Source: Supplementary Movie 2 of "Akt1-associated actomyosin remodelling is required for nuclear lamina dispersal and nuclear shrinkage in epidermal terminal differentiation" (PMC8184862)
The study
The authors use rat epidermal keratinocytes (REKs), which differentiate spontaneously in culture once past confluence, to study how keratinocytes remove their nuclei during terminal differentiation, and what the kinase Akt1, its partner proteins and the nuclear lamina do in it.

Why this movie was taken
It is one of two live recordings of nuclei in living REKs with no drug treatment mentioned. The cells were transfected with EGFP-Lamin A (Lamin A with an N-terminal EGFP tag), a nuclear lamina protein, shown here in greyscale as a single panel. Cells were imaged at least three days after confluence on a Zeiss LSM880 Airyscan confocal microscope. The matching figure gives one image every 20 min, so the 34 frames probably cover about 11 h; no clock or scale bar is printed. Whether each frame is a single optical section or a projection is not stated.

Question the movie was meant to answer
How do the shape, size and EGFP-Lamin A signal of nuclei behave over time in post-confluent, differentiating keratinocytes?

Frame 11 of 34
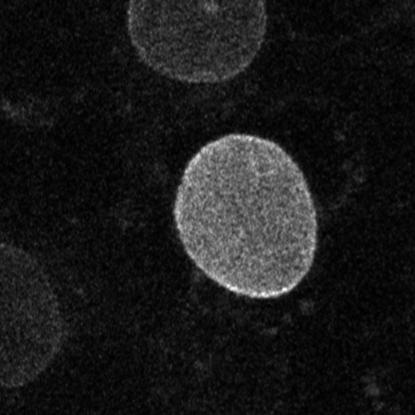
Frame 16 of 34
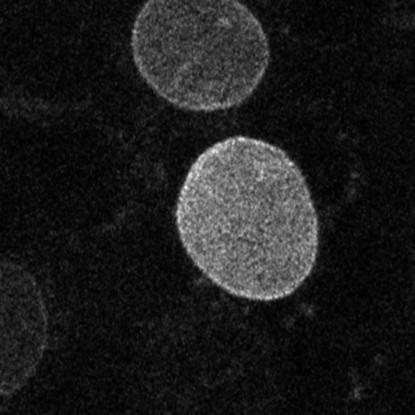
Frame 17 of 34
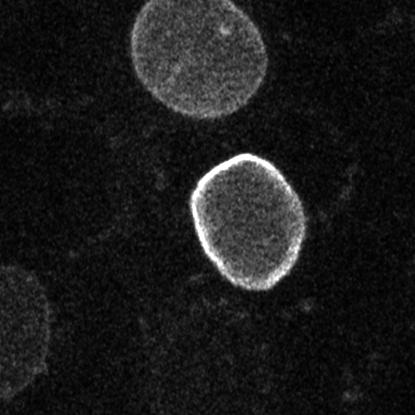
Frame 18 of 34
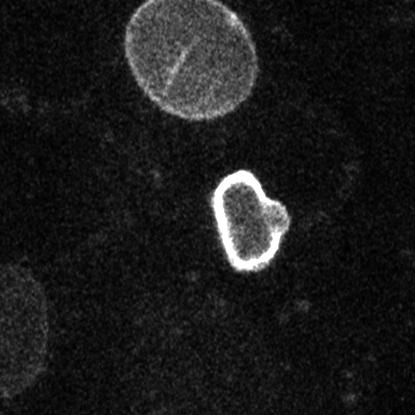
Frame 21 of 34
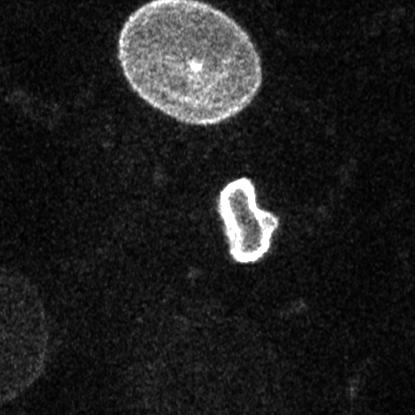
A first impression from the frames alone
Abrupt, concentric nuclear collapse in which interior lamin A signal drops as the rim brightens. Seen: after about 5 h of stable size, the nucleus loses about a third of its sectional area in one interval and is near a third of its starting area one interval later. The centre barely moves. In frame 17 the rim becomes bright and thick while the interior becomes dimmer than in frame 16. Established: phosphorylation of A-type lamins, for example in mitosis, drives them off the rim into the nucleoplasm, the opposite of this pattern. Inference: either a very flat nucleus lost tension and rounded up, moving its upper and lower lamina out of the section, or nucleoplasmic lamin A moved onto the rim while the nucleus lost water. Either way the visible sequence is compaction of lamina, not its dispersal, in a context where lamina breakdown was expected. Only one nucleus does this.

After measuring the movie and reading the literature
Skin-cell nucleus suddenly shrinks; lamin rim brightens
One skin-cell nucleus that was stable for about five hours shrank to a third of its cross-section in two frames while its lamin edge brightened and its middle briefly dimmed; the paper already reports this shrinkage, and the cause of the dimming is untested but may simply be the top and bottom of the nucleus leaving the imaged plane.

What is untested comes first. There is no z-stack, DNA dye or death marker for this nucleus, so its height, volume and death route cannot be measured here. Everything below rests on one collapsing nucleus.

What is seen. The central nucleus keeps its size for 16 frames (about 5 h at the inferred 20 min interval), loses 34% of its section in one frame and 67% in two, and ends at 18%, whichever threshold is used. At the first step the rim brightens and thickens while the interior signal halves, from 98 to 52; no earlier step exceeded 5.4%. Neighbours and debris do not jump, so the whole field did not move or refocus.

What it means. If interior lamin A had simply moved to the rim within the plane, the plane's total would be kept. It falls by 40%. This is not clipping: in the 10 of 24 sectors with almost no clipped pixels, the total still falls to 0.587 as the rim gains. The likeliest account is geometric: the nucleus narrows and grows taller, and its roof and floor contribute less to the section. Side views of the two lamin-tagged nuclei the paper shows are narrower, taller by eye and smaller in volume (6D, S4G). Pure constant-volume rounding therefore does not fit those nuclei.

What goes against it. The interior partly recovers over the next five frames. Rim contrast was already falling before collapse, so a local focus drift may contribute. A second published nucleus dims before it shrinks (S4D), and a third shows no evident dip (S3E). Rim gain is visible in 3 of 3 published sequences; clear interior dimming in 1 of 3.

Is it known? The shrinkage is the stated result of this movie: about 10% of EGFP-Lamin A nuclei, within 40 min, with volume loss. Fig. 6C seems to be this nucleus and its kymograph shows the bright rim and dark interior. Movie 1 is the non-shrinking comparison. The paper also explains why EGFP-Lamin A does not disperse: only a cleaved C-terminal fragment leaves. PMC7099034 filmed cornifying human keratinocyte nuclei expanding in z while shrinking in xy.

What is left as new is one unremarked, probably optical, one-frame dip in one nucleus. Unsaturated z-stacks at about 1 min would settle it. Caspase-driven death is not excluded: the inhibitor was tested on lamin dispersal, not shrinkage.

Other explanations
1) Diffuse lamin A moved onto the rim. For: rim excess rises 123k to 514k as the plateau halves. Against: total not conserved, even where nothing is clipped. Partial movement is not excluded; 0.1 as main cause. 2) Pure rounding at constant volume, as in HUVECs. Fits rim and interior, but the paper measured volume loss in both lamin-tagged nuclei shown and 68.5% on average with H2B; 0.05 as the whole story. 3) Local focus change: this nucleus shifting in z relative to the section. Field-wide jump excluded by neighbours and debris, but a local shift is supported by the pre-collapse trend; 0.15 as main cause of the dip, 0.01 for the collapse itself. 4) EGFP dimmed by cell acidification. Could lower the whole signal; but the rim rises. Untested; 0.05. 5) Leakage of soluble EGFP-Lamin A. Background rise is field-wide; 0.05. Separately, as a cause of the collapse, ordinary apoptosis is not excluded (0.07): no fragmentation in the 17 frames after it, but no caspase marker; the paper's caspase inhibitor was tested on pSer404 lamin dispersal, not on shrinkage.

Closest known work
PMC8184862 (source, opened): same event and same movie; does not discuss the interior dip. PMC7099034 (opened): in human epidermal equivalents, granular cells and nuclei temporarily expand in z while nuclei shrink in xy, about 9 min to maximum expansion and 9 min to flattening; same geometry, but DNA dye not lamin, tissue model, and DNA leakage follows. PMC12910434 (opened at passages): HUVEC nuclei round and wrinkle on F-actin disruption at constant volume and area; no volume loss. PMC8051949 (opened at passages): lamin A/C and LINC tension falls in differentiating mouse keratinocytes; no collapse filmed. PMC9617480 (abstract only): lamin C moves fast to rupture sites; local, not whole-rim. Left as new: only the measured one-frame interior dip with non-conserved section total, in one nucleus, probably optical.

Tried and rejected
In-section conservation of signal: rejected, now also without clipping (10 of 24 sectors, ratio 0.587). A 16 px rim-band sum looked conserved (740k to 742k), but the band also holds interior haze; replaced by plateau and rim-excess. Leak map: rise field-wide, not centred on the nucleus. Registration for a stage jump: unreliable on sparse debris; settled by eye. Threshold choice: no effect on the ratios. Earlier wording that the S4D dimming simply repeats the event was narrowed: there, dimming starts before shrinkage.

